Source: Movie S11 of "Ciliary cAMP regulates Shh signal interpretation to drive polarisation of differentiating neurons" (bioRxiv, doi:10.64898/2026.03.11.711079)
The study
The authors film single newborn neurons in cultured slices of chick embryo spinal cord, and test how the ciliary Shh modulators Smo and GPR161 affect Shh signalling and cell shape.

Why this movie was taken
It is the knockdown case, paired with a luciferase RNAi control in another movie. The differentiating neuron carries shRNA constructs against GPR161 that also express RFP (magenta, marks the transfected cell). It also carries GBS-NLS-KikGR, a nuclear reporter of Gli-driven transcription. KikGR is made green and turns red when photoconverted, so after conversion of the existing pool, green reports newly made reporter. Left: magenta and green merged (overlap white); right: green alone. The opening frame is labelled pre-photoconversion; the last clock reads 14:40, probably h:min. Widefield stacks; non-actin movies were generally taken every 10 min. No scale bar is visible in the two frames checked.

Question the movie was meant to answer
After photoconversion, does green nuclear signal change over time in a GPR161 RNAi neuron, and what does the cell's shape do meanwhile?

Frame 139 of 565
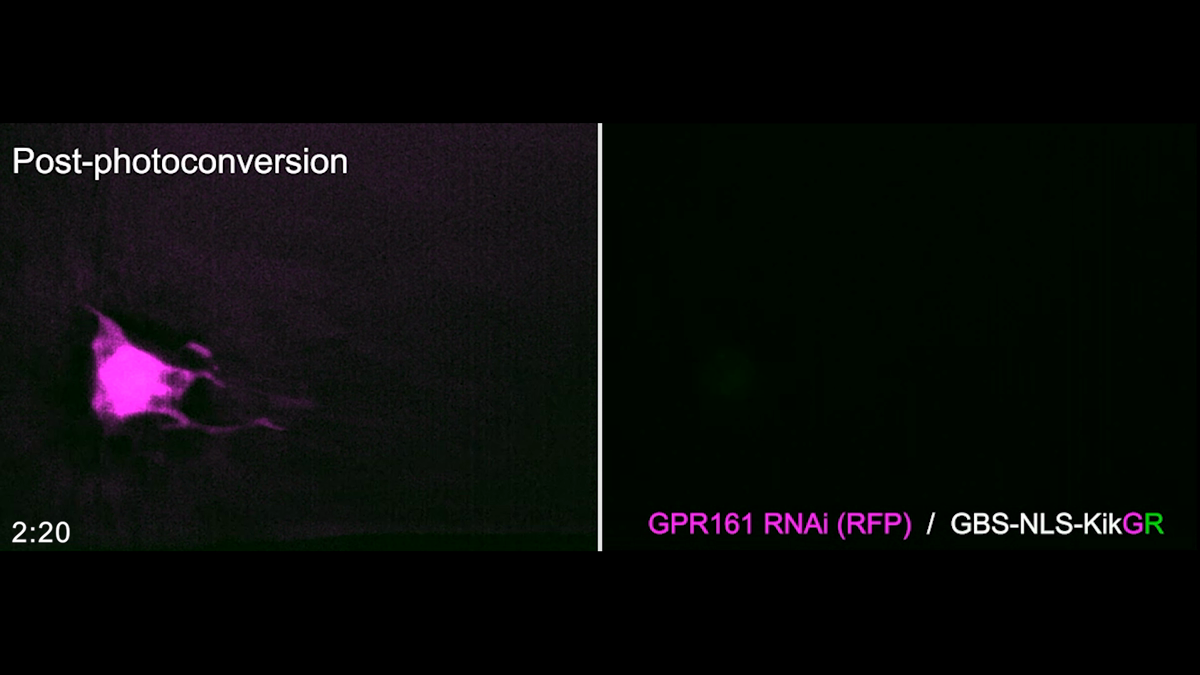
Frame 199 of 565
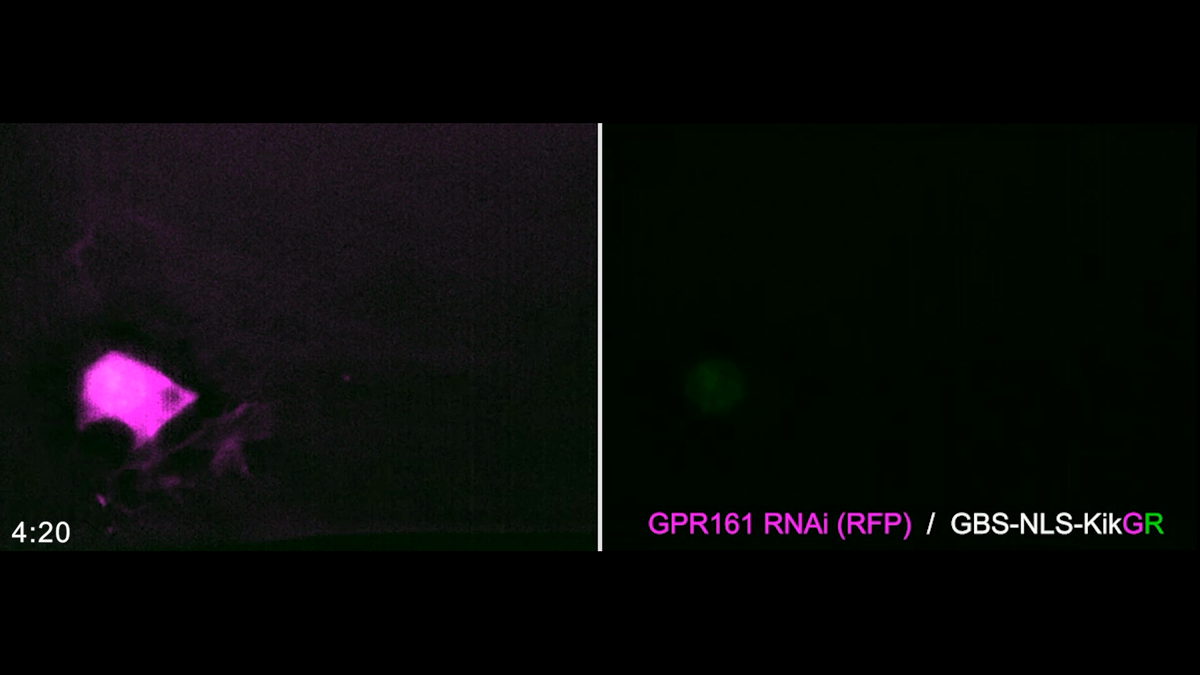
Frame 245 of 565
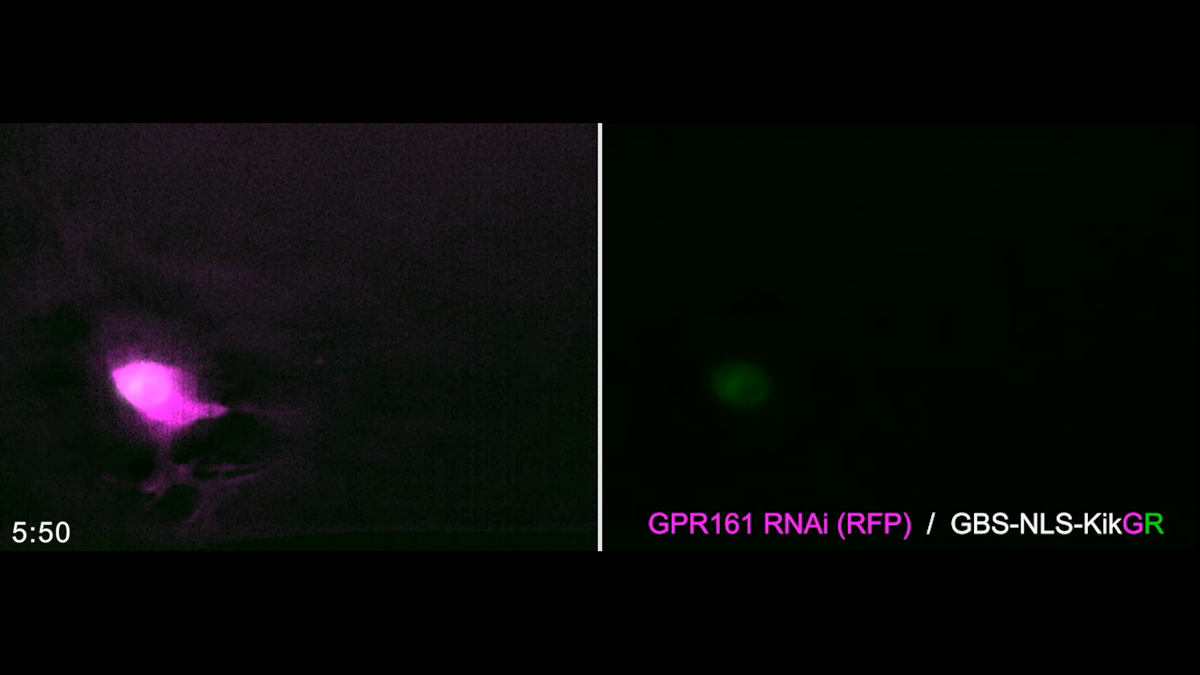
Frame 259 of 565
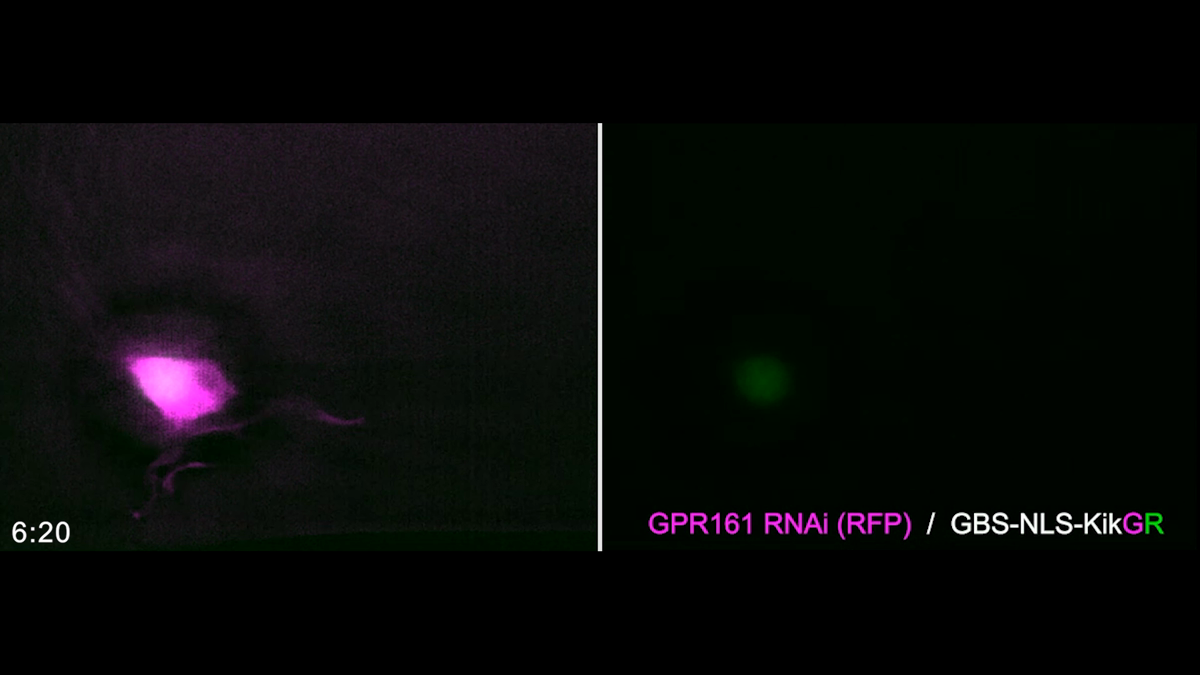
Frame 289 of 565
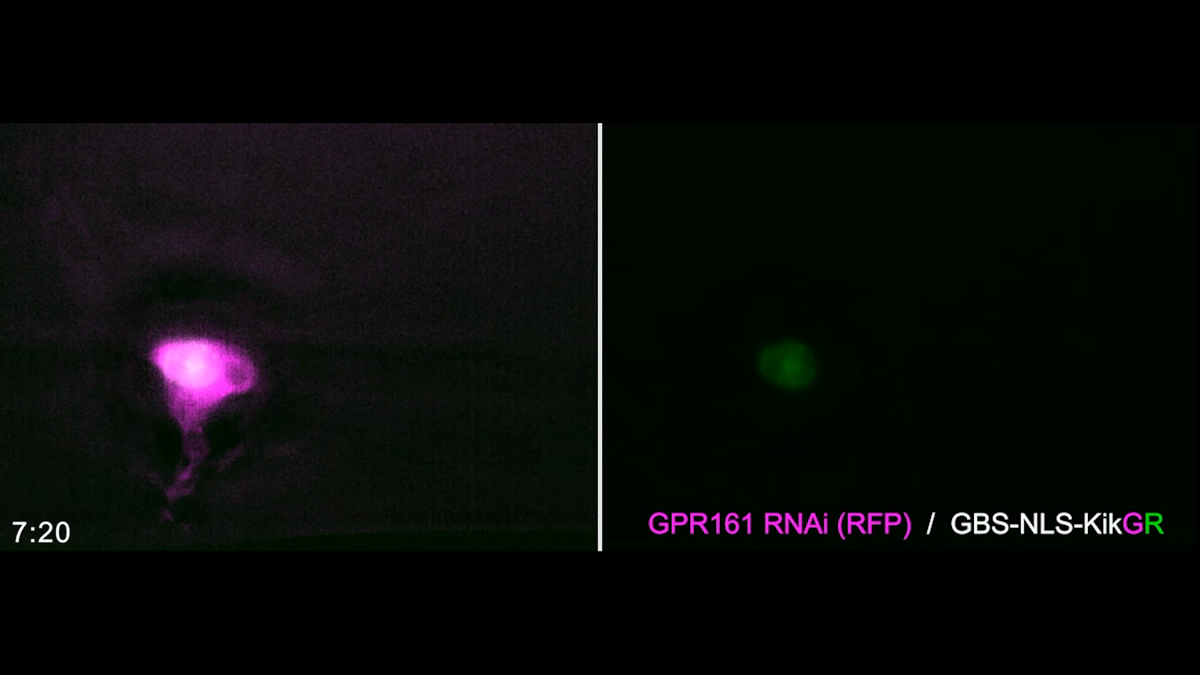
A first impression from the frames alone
A rounded RFP-excluding space recurs for about six hours where the axon used to leave the soma. Seen: round RFP-poor spaces lie at this pole at 1:30, 2:00, 2:20, 3:30, 4:20 and 4:50. The space looks open to the edge at 5:20, is not seen at 5:50, and a round space is present again at 6:20-7:20 with a cytoplasmic rim. It first becomes evident after the visible axon has been lost. Known: growth-cone collapse in other neurons can internalise membrane in large endocytic vesicles. Guess: surplus membrane from the withdrawn axon may be taken up there as a vacuole that periodically opens or collapses. A fold between two process bases, or a stressed, swollen compartment, could look the same.

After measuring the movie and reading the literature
Round dark space recurs beside a neuron's nucleus
In one filmed chick neuron with GPR161 knocked down, a round space up to about 3 micrometres wide that excludes the red cell label appears repeatedly over about six hours on the side where the axon had been, but the film cannot show whether it is a vacuole inside the cell or a dent from outside.

This is one cell, and the tests that would identify the structure (membrane label, fluid dextran, optical sections) cannot be run on this film. The one test of timing that could be run spoke against the first reader's idea.

The neuron, depleted of GPR161, pulls back its axon and makes short, unstable processes. The first reader saw a round, label-free space at the old axon pole and guessed that membrane from the lost axon was being taken in there.

A round dim spot does recur. A closed-rim test finds it at the axonal pole at 17 of 36 time points from 1:30 to 7:20, but deep at only 6 of 36; at 0 of 9 time points from 0:00 to 1:20; and at 0 of 44 afterwards. In the control neuron of Movie S10 the same test gives 1 of 84 image steps, or 8 of 84 at a threshold scaled to its dimmer soma, while an implanted spot is found in 82 of 84. At its clearest it is 2.5-3 um wide by the scale bar of Fig 3B'. Between 3:40 and 6:50 it moved 30 px as the nucleus moved 40 px, although tissue drift was not excluded.

Several measurements go the other way. The second image before photoconversion, with the axon intact, holds two dark patches deeper than any later spot; one lies on the axonal side, the other inside the nucleus. So mottling in this cell predates axon loss. Spots first appear while a new process is extended, two or three coexist, and they sit beside an open gap. No closed polar spot is found at 5:20-6:40, and at 5:20 a notch opens to the outside. Saturation hides most of the soma.

A vacuole remains the best single reading, at about 45%. An indentation is the main rival: in S3, with a membrane label, processes close around gaps of roughly 8-10 um outside the soma, and the control soma is deeply notched. Image processing cannot be dismissed. Of three GPR161 RNAi cells opened, only this one shows the spot.

Figures 2, 3 and 5, supplementary Figures S3 and S4, and the text passages read do not report it. Macropinocytosis during growth-cone collapse is known, as are large vacuoles in detached epithelial cells with disrupted actin. What is left is a possible intrasomal case in one neuron, with identity, cause and mechanism untested.

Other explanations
1. Indentation around an unlabelled neighbour, or a fold between process bases (about 35%). For: S3's membrane marker shows processes closing round voids of roughly 8-10 um at the soma; control S10 has deep C-shaped concavities; S11 itself has a forked gap at 1:40-2:20 and a notch at 5:20. Against: the spot is about 3 times smaller, rimmed, and moves with the nucleus. Enclosure in depth untested.

2. Deconvolution, saturation or display mottling (about 12%, raised). For: dark halos, saturation, and the two deeper pre-conversion basins, one intranuclear. Against: similar side at 17 of 36 time points, and only 1 of 84 in S10, though S10 is not saturated in the same way.

3. RFP-excluding organelle cluster, e.g. Golgi or centrosome region (about 8%). For: juxtanuclear, axonal side. Against: sharp round edge, absent at many time points. No marker; untested.

4. Phototoxic vacuolation as the cause of a vacuole. For: closed basins start 2:00 after conversion. Against: none clear in the photoconverted S10 and S13 cells (2 cells; S13 by eye on sampled frames), and dark patches before conversion. Untested.

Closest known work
PMC10565356 (opened by passages), nearest: Netrin-1/UNC5 growth-cone collapse and axon retraction need macropinocytosis, shown with dextran and EIPA; it states that Shh, Ephrin-A2 and Slit2 also stimulate macropinocytosis in growth cones, citing Kolpak 2009 for Shh repulsion (not opened). Same: neurons, collapse, large endocytic vacuoles. Differs: growth cones, not the soma; markers used; no GPR161.

PMC11542918 (opened by passages): suspended mammary epithelial cells with F-actin inhibitors form vacuoles over 500 nm that coalesce into one giant vacuole by a macropinocytosis-like, septin- and dynamin-dependent process. Same: large vacuole with disturbed actin. Differs: epithelial, detached, drug-induced, with membrane and dextran evidence.

Abstract only: PMC3337222 (membrane retrieval in growth cones); PMC3062553 (endocytic machinery just proximal to the soma in migrating neurons); PMC5532600 (swelling of the proximal leading process).

Left as new: only a possible micrometre-scale space in the soma of one newborn spinal neuron, identity unproved.

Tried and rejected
- Black-tophat measure also scored ragged edges; replaced by the closed-rim test, whose false hits include 1:40, 2:20 and 10:00 away from the pole.
- First nuclear tracking was spoiled by label text; repeated on a text-free crop.
- Masked drift correction returned zero for all pairs and cannot be trusted.
- Link with the axon loss at about 0:50: not supported. Deeper patches existed before it, and spots appear while new processes are out (1:30-2:20, 3:30).
- Periodic opening and closing: rejected as a claim; one notch at 5:20 and gaps overlapping focus and shape changes.
- GPR161 dependence: 1 of 3 GPR161 RNAi cells opened; not supported.
- The control test used only S10; implants sat in the thickest soma region, not at the pole, so sensitivity at the pole is untested.

